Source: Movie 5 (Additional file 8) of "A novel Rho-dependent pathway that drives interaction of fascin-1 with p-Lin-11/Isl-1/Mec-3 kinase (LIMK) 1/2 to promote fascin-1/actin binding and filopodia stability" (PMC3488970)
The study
The authors use cultured mouse myoblasts and human colon carcinoma cells to ask whether Rho signalling, including the kinases downstream of it, regulates fascin-1 and the cell protrusions that contain it.

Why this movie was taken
It is one of a set of live confocal movies of SW480 human colon carcinoma cells on laminin, all expressing mRFP-fascin-1 together with GFP alone (control), wild-type GFP-LIMK1, or mutant GFP-LIMK1. This one is wild-type GFP-LIMK1. LIMK1 is a kinase activated by Rho kinases. Left panel: merge, GFP-LIMK1 in green, mRFP-fascin-1 in magenta, overlap pale to white. Right panels: the boxed 15 × 15 µm region enlarged in greyscale, GFP above and RFP below. The thin projections at the cell edges are filopodia. One image every 2 s; the printed clock (min:s) runs from 00:00 to 02:20. No scale bar; the box side is 15 µm.

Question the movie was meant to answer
Where are LIMK1 and fascin-1 in these cells, and how do the filopodia behave over time when wild-type LIMK1 is expressed?

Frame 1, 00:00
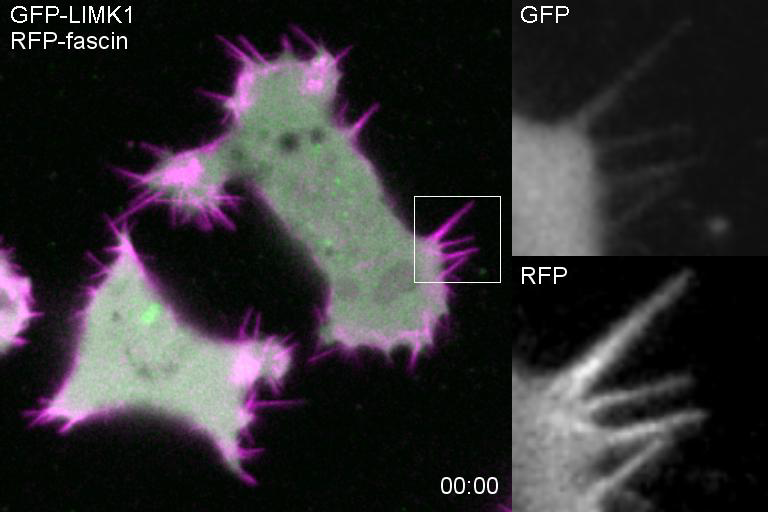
These SW480 carcinoma cells are gripping laminin and extending filopodia, slender protrusions built on parallel actin filaments that grow at the tip. Fascin-1 cross-links those filaments into stiff bundles, and in other cells it exchanges on and off actin within seconds. LIMK1, activated by Rho kinases, is best known for phosphorylating cofilin, which blocks cofilin from severing and disassembling actin. The experiment asks whether LIMK1 also acts on fascin-1, so the movie tests whether the two proteins share a location and how long filopodia last when wild-type LIMK1 is expressed.

At the start the cells already carry many filopodia, clustered at corners and protruding lobes and sparse along smooth or concave edges. mRFP-fascin-1 is concentrated in these shafts and in patches at the lobes behind them. GFP-LIMK1 instead fills the cell body, with one bright spot inside the lower cell, perhaps a vesicle cluster or aggregate. In the boxed region, four fascin-rich filopodia reach about 5.5 to 9 µm, and the longest is brightest toward its base, probably where the bundle is thicker. LIMK1 is detectable along them but faint, so it enters filopodia; whether it binds there or simply diffuses in needs the GFP-alone control. One frame cannot show whether they are growing, stable or retracting.

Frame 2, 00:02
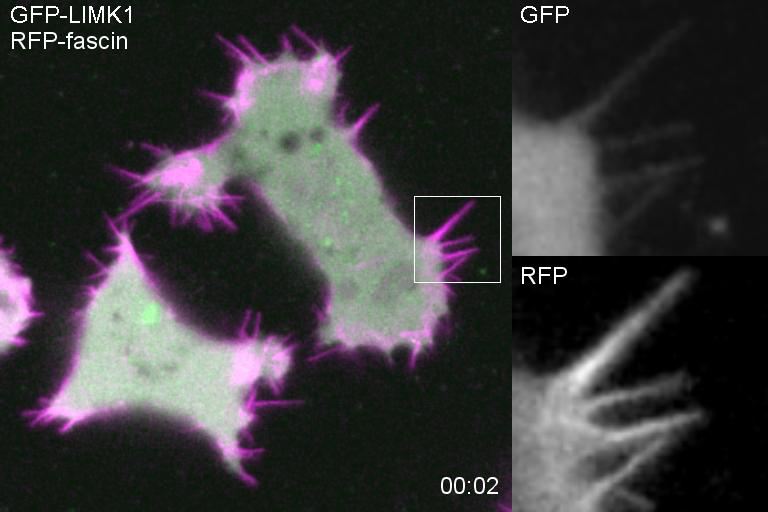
The filopodia hold their length over these two seconds. In the boxed region the same four fascin-rich shafts persist, with tips within a fraction of a micrometre of where they were. That doesn't show they are stable: growth and retraction speeds of 0.25-1 µm per minute have been reported for filopodia (PMC2992051), and even at 0.1 µm per second a tip would move only 0.2 µm between these frames.

The lowest shaft keeps its distance from its neighbour, about 1.2 µm where its tip comes nearest, so the two bundles are still separate. A short, faint fascin strand leaves the base of the lowest shaft. It is already present at the start and only looks crisper now, so it is probably a small filopodium close to the edge of the focal plane rather than a new protrusion.

Fascin remains strongest at the base of the longest filopodium, suggesting that the thicker part of the bundle is maintained even if individual fascin molecules are exchanging. LIMK1 still fills the cell body and runs faintly along the shafts, with no visible accumulation at their tips.

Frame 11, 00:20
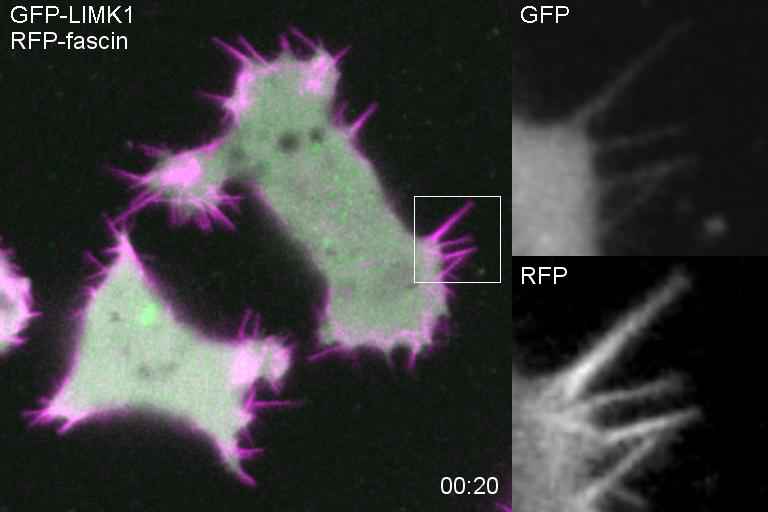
Filopodia are maintained at one edge of the upper cell while its left lobe builds a new one. Beside an existing filopodium on that lobe, a fascin-rich shaft lengthens by about 1.1 µm in 18 s, some 0.06 µm per second, probably as actin assembles at its tip and fascin bundles the new filaments.

The boxed filopodia do not do this. Their fascin tips end 0.2-0.4 µm further in, up to about 0.2 µm of it shared with a speck outside the cell, so any real shortening is small. At the left lobe's rate they would have gained over a micrometre. Their tip assembly is therefore either balanced by rearward actin flow and disassembly, or slow; constant length cannot separate these. The tip of the lowest shaft has drawn in beside the third and now nearly meets it. The short strand at the base of the lowest shaft persists, favouring a real small filopodium.

LIMK1 remains cytoplasmic and faint along the shafts, without enrichment at tips. Whether it contributes to this persistence, perhaps by restraining cofilin, needs the GFP-alone and mutant movies.

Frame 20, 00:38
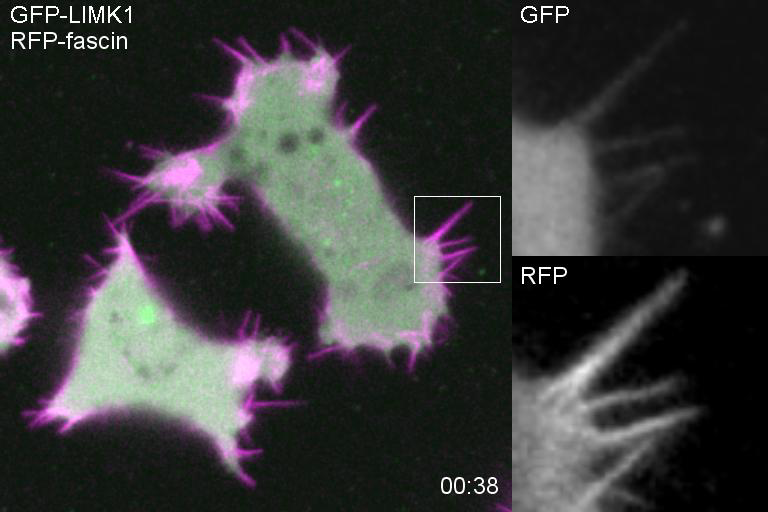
The left lobe of the upper cell keeps extending its new filopodium, by a further 0.8 µm or so in 18 s (about 0.04 µm per second), while the boxed filopodia hold their reach. One cell thus supports net tip assembly in one place and near-balance in another, so the difference must be set locally, perhaps by activators at the tips or by adhesion to laminin.

In the boxed group the lowest shaft stays drawn in against the third near its tip, without pulling away again. At the root of the longest shaft, fascin repeatedly shows as two prongs, one reaching into the cell edge, and then as a single compact base. These switches occur from frame to frame and do not build up, so small tilts through focus or rapid cortical fluctuation explain them better than steady inward spread. A uniform fascin label cannot show filament movement, so treadmilling in these shafts remains a guess.

LIMK1 remains faint along the shafts and does not visibly gather at the roots. Inside the cell body, small LIMK1 spots shift position, perhaps moving vesicles or aggregates, with no evident link to filopodia.

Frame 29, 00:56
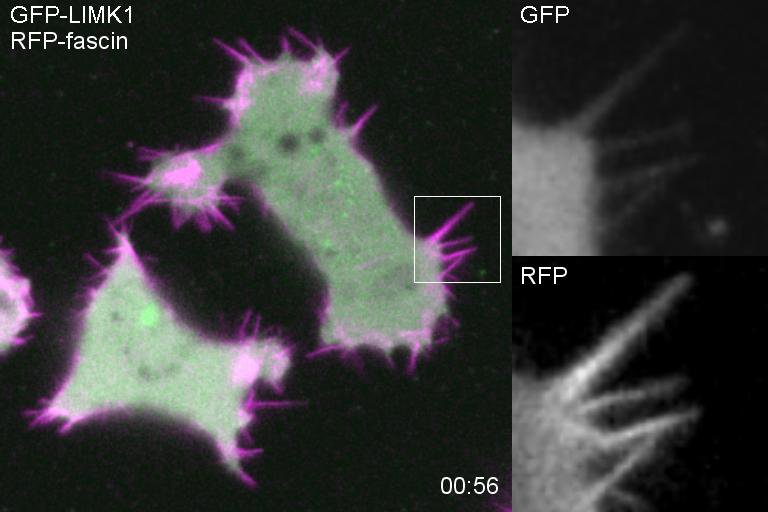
The upper cell goes on growing filopodia from its left lobe while holding the boxed ones. The lobe's new shaft gains about another 0.8 µm, and beneath the lobe two fascin strands draw together into one V-shaped projection, which suggests lateral merging of bundles. By the end of the interval a stub about a micrometre long stands up from the lobe's upper edge.

Over the same 18 s the boxed tips shift by no more than about 0.35 µm, a net rate of roughly 0.02 µm per second or less, so any assembly at these tips must be almost exactly offset or very slow. At the root of the longest shaft, the inward fascin prong fades within about 10 s, then returns in single frames before the root looks compact again. Such reversals fit a root bundle tilting in and out of the focal plane, or brief reorganisation of fascin-bound actin. The root of the third shaft runs back toward its neighbour's, so these bundles may share a cortical actin base.

LIMK1 remains diffuse in the cytoplasm and faint along the shafts, with no visible recruitment to the roots as they change.

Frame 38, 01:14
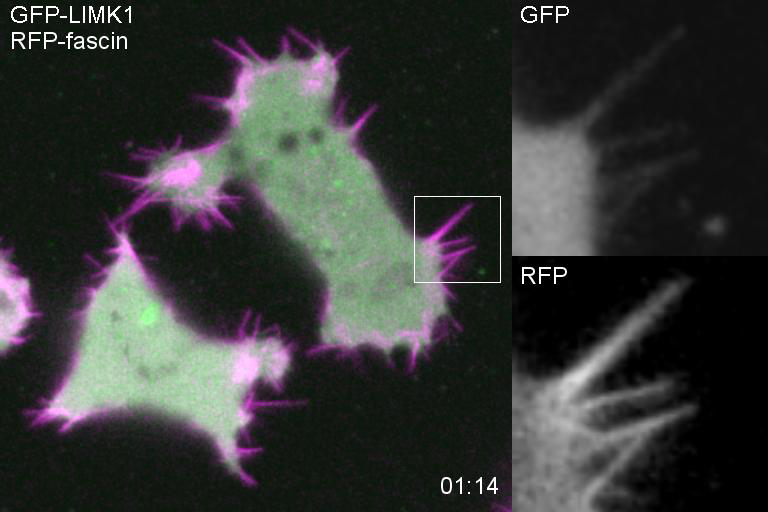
A second filopodium now shoots up from the left lobe of the upper cell. From the stub present at 00:56 it lengthens by about 1.4 µm in 18 s, near 0.08 µm per second, and its neighbour on the lobe gains about 1.2 µm. Fascin lines both as they grow, so bundling keeps pace with tip assembly.

The boxed filopodia still neither grow nor collapse: the longest and third tips shift by about 0.2 µm, much of it shared with the speck outside the cell. They do move sideways. The lowest and third shafts draw closer along their whole length, the gap near their roots narrowing from about 2.3 to 1.9 µm, and the point where they meet shifts toward the cell. The second shaft's faint fascin tip looks slightly shorter, but too little to call retraction. The curved fascin link between the two middle shafts sharpens within a few seconds, then fades, which weakens my suggestion that they share a cortical base: a transient contact or focus change fits as well.

LIMK1 stays diffuse and faint along the shafts, without gathering at roots or tips. If it supports persistence or growth, it probably does so without visible local accumulation, but one condition cannot show that it does.

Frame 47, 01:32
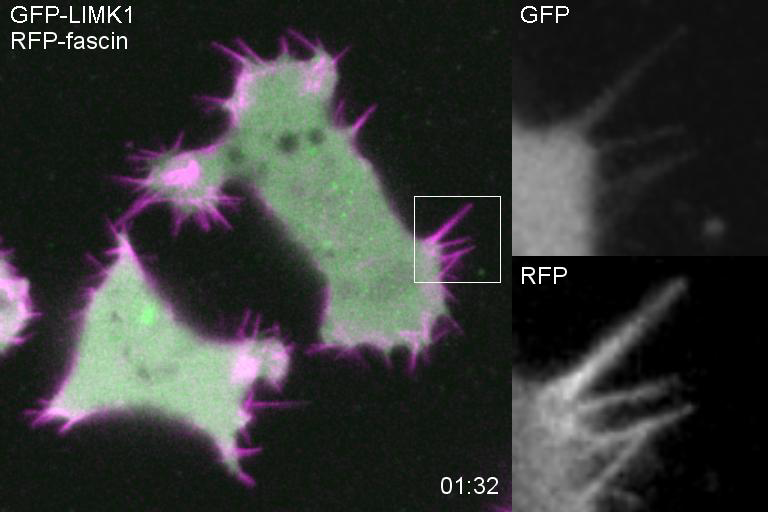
The left lobe continues to add filopodia while the boxed set persists, now for 92 s. The lobe's upward filopodium gains about 0.8 µm and its neighbour about 0.6 µm, slower than before. From about 01:22 a further fascin spike appears between the lobe's left-pointing filopodia and lengthens, and the projection beneath the lobe reaches about 0.6 µm further out.

The boxed tips move by only about 0.2 µm, within the frame-to-frame jitter. The second shaft's slight shortening did not continue, so a faint tip flickering is likelier than early retraction. The fascin-bundled cores remain intact, with no buckling or collapse as expected if cross-linking were lost. The lowest and third shafts now overlap farther back along their length, as if zipping together, though pivoting without attachment would look alike. Fascin at the root of the longest shaft again broadens, and neighbouring roots blur and sharpen from frame to frame, fitting small tilts through focus rather than directed flow.

LIMK1 is most visible in the thickest shaft and barely detectable in the thinnest. That pattern is expected if it simply fills the available cytoplasm, though weak binding to the bundle would look similar. Only the GFP-alone control can separate these.

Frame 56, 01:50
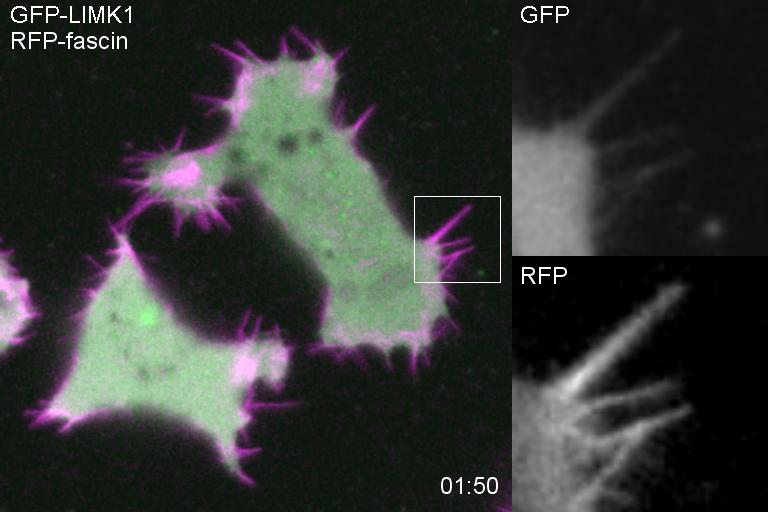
The boxed filopodia are still being maintained, now for 110 s, while the left lobe redistributes its own. Three filopodia there keep growing: the upward one and its left-pointing neighbour by about 0.6 and 0.8 µm, and the youngest spike by about 0.9 µm, all near 0.03-0.05 µm per second. The lobe's older long filopodium, just below them, appears to shorten by roughly a micrometre. Growth and withdrawal thus proceed side by side, as if neighbours were drawing on a shared actin supply, though that is a guess.

The longest boxed shaft sits slightly inward and lower, but its root and the speck outside the cell also shift, so its length, about 8.5 µm, is essentially unchanged. The other boxed shafts keep their reach, and fascin remains continuous along each. At the root of the longest, fascin again reaches into the cell edge midway through the interval, then returns to a compact, bright base. The distal shaft changes little, probably because the bundle stays stiff while its anchorage wobbles or tilts.

LIMK1 remains faint along the shafts and does not gather at this root. Its contribution to filopodial persistence is still unresolved here.

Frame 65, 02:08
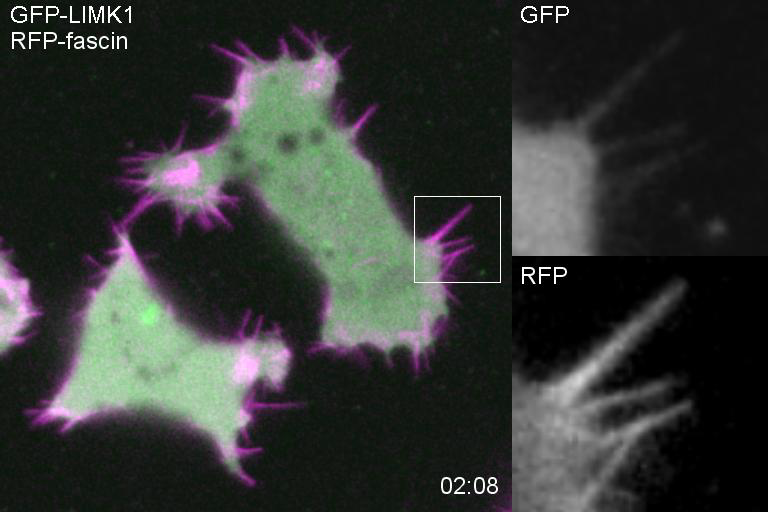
A new branch of filopodia now forms at the top of the upper cell. From about 01:56 a pointed stub there splits into two fine shafts, and the one leaning away from the lobe lengthens by about 1.3 µm in 12 s, near 0.1 µm per second, the fastest growth so far. On the left lobe the youngest spike also gains about 0.8 µm, while the upward filopodium has almost stalled. Growth is thus episodic, with each filopodium speeding up and slowing on its own schedule.

The boxed filopodia are still being maintained, now for 128 s. The longest and third tips shift by about 0.3 µm or less, a displacement similar to the speck's. Unbroken growth at the new branch's rate since the start would have covered almost 13 µm, more than the longest shaft's full length, so tip assembly there is either balanced by loss or largely paused. Fascin still lines each boxed shaft. At the root of the longest it is less compact again, another reversible fluctuation, and the lowest and third shafts stay overlapped along their outer parts.

LIMK1 looks slightly fainter in the longest shaft while the fascin core stays intact, so this is probably focus or noise rather than LIMK1 leaving the bundle.

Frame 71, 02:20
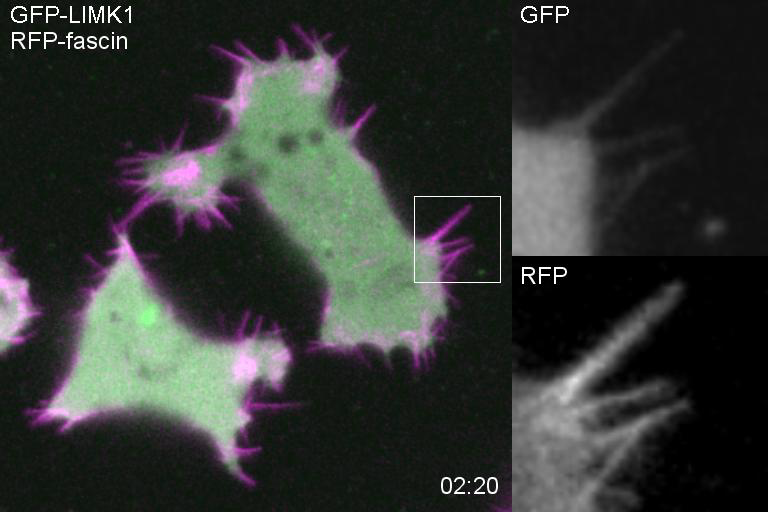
The cell ends the movie with both behaviours side by side: held filopodia in the box and growing ones at its lobes. Over these last 12 s the new branch at the top of the cell gains about another 0.8 µm, and two left-pointing filopodia on the left lobe gain about 0.5 µm each. The longest boxed tip moves by about 0.2 µm, as does the speck outside the cell, so there is no measurable growth or retraction there. Fascin still lines all four boxed shafts, and the root of the longest becomes compact and then less so within seconds. LIMK1 is still detectable in that shaft, somewhat dimmer than at the start, and is clearer in the lowest one, so it has not left the filopodia.

Over 140 s, fascin is concentrated in the filopodia, while LIMK1 is mainly cytoplasmic and faint along the shafts. The two proteins therefore share these protrusions, but that does not show that they bind each other. LIMK1 could probably favour persistence by limiting cofilin-driven disassembly or by acting on fascin, but the movie cannot distinguish these from filopodia that would be stable anyway. That requires the GFP-alone and mutant movies.

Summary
These SW480 cells hold long-lived, fascin-rich filopodia on laminin while adding new ones at their lobes. Fascin cross-links parallel actin into stiff bundles; LIMK1, in other work, inhibits cofilin and so slows actin disassembly. mRFP-fascin-1 marks the shafts and lobes throughout, while GFP-LIMK1 fills the cell body and is faint along the shafts. All four boxed filopodia persist from 00:00 to 02:20. After allowing for drift, the longest goes from about 8.9 to 8.5 µm and the third from about 5.3 to 4.9 µm. The second loses about 0.8 µm of visible fascin but only about 0.3 µm measured by LIMK1, so fading of the fascin label explains part of it. Their tip assembly is either balanced by loss or nearly paused. The root of the longest flickers between compact and pronged without a trend, probably through focus or brief cortical movement.

Elsewhere on the upper cell filopodia grow. One on the left lobe lengthens steadily by about 6 µm over the movie, near 0.045 µm per second. Others start there at about 00:56 and 01:22, and a branch forms at the top of the cell from about 01:56. An older left-lobe filopodium shortens. The cells are therefore not globally frozen.

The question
The movie answers partly. Localisation is fairly clear: fascin-1 is concentrated in filopodia and lobes, and LIMK1 is mainly cytoplasmic, entering filopodia without tip or root enrichment (boxed panels at 00:00, 01:14 and 02:20). In the GFP-alone movie, GFP also runs faintly along filopodia, so LIMK1's signal there is not evidence of binding. Reviews report from FRET and pull-down work, including this movie's own study, that ROCK-activated LIMK1 associates with fascin-1 and promotes filopodial stability, with LIMK kinase activity not needed for the interaction (PMC10000741). Behaviour is clear for this cell: most filopodia survive all 140 s, with slow, local growth and some shortening (left lobe at 00:20, 01:14 and 02:20). The GFP-alone cell looks very different, with most boxed filopodia replaced within 20-40 s. The LIMK1-T508A cell, which lacks the activating phosphorylation site, loses several boxed filopodia by about 01:42, and the LIMK1-D460A cell has few to begin with. This agrees with a stabilising role for activated LIMK1, but with one movie per condition it does not establish cause.

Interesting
First, the lowest boxed filopodium draws in against the third. They are about 1.2 µm apart near its tip at 00:00, nearly meet by 00:20, and then overlap progressively further back, the meeting point moving about 2 µm toward the cell as their roots also approach. This could be zipping of adjacent bundles or sideways drift of their roots. I am sure of the convergence, unsure of contact. Volume imaging and electron microscopy would test it.

Second, fascin-rich strands from the upper cell's left lobe reach the lower cell's apex in every frame shown. Two side-by-side strands at 00:00 become one thicker strand by about 01:14. It could be a stabilised cell-cell contact or leftover retraction fibres. The apparent bridge is clear, its nature is not. Cadherin imaging and laser cutting would help.

Third, growth is local: the left lobe builds several filopodia, one from a stub at 00:56 to about 5 µm, while the boxed edge builds none of comparable length. I am confident of the growth, since the tips advance steadily over many frames, but not of its cause. Tip formins or Ena/VASP proteins, adhesion, or local Rho activity could differ. Imaging a tip marker with a Rho activity sensor would test it.

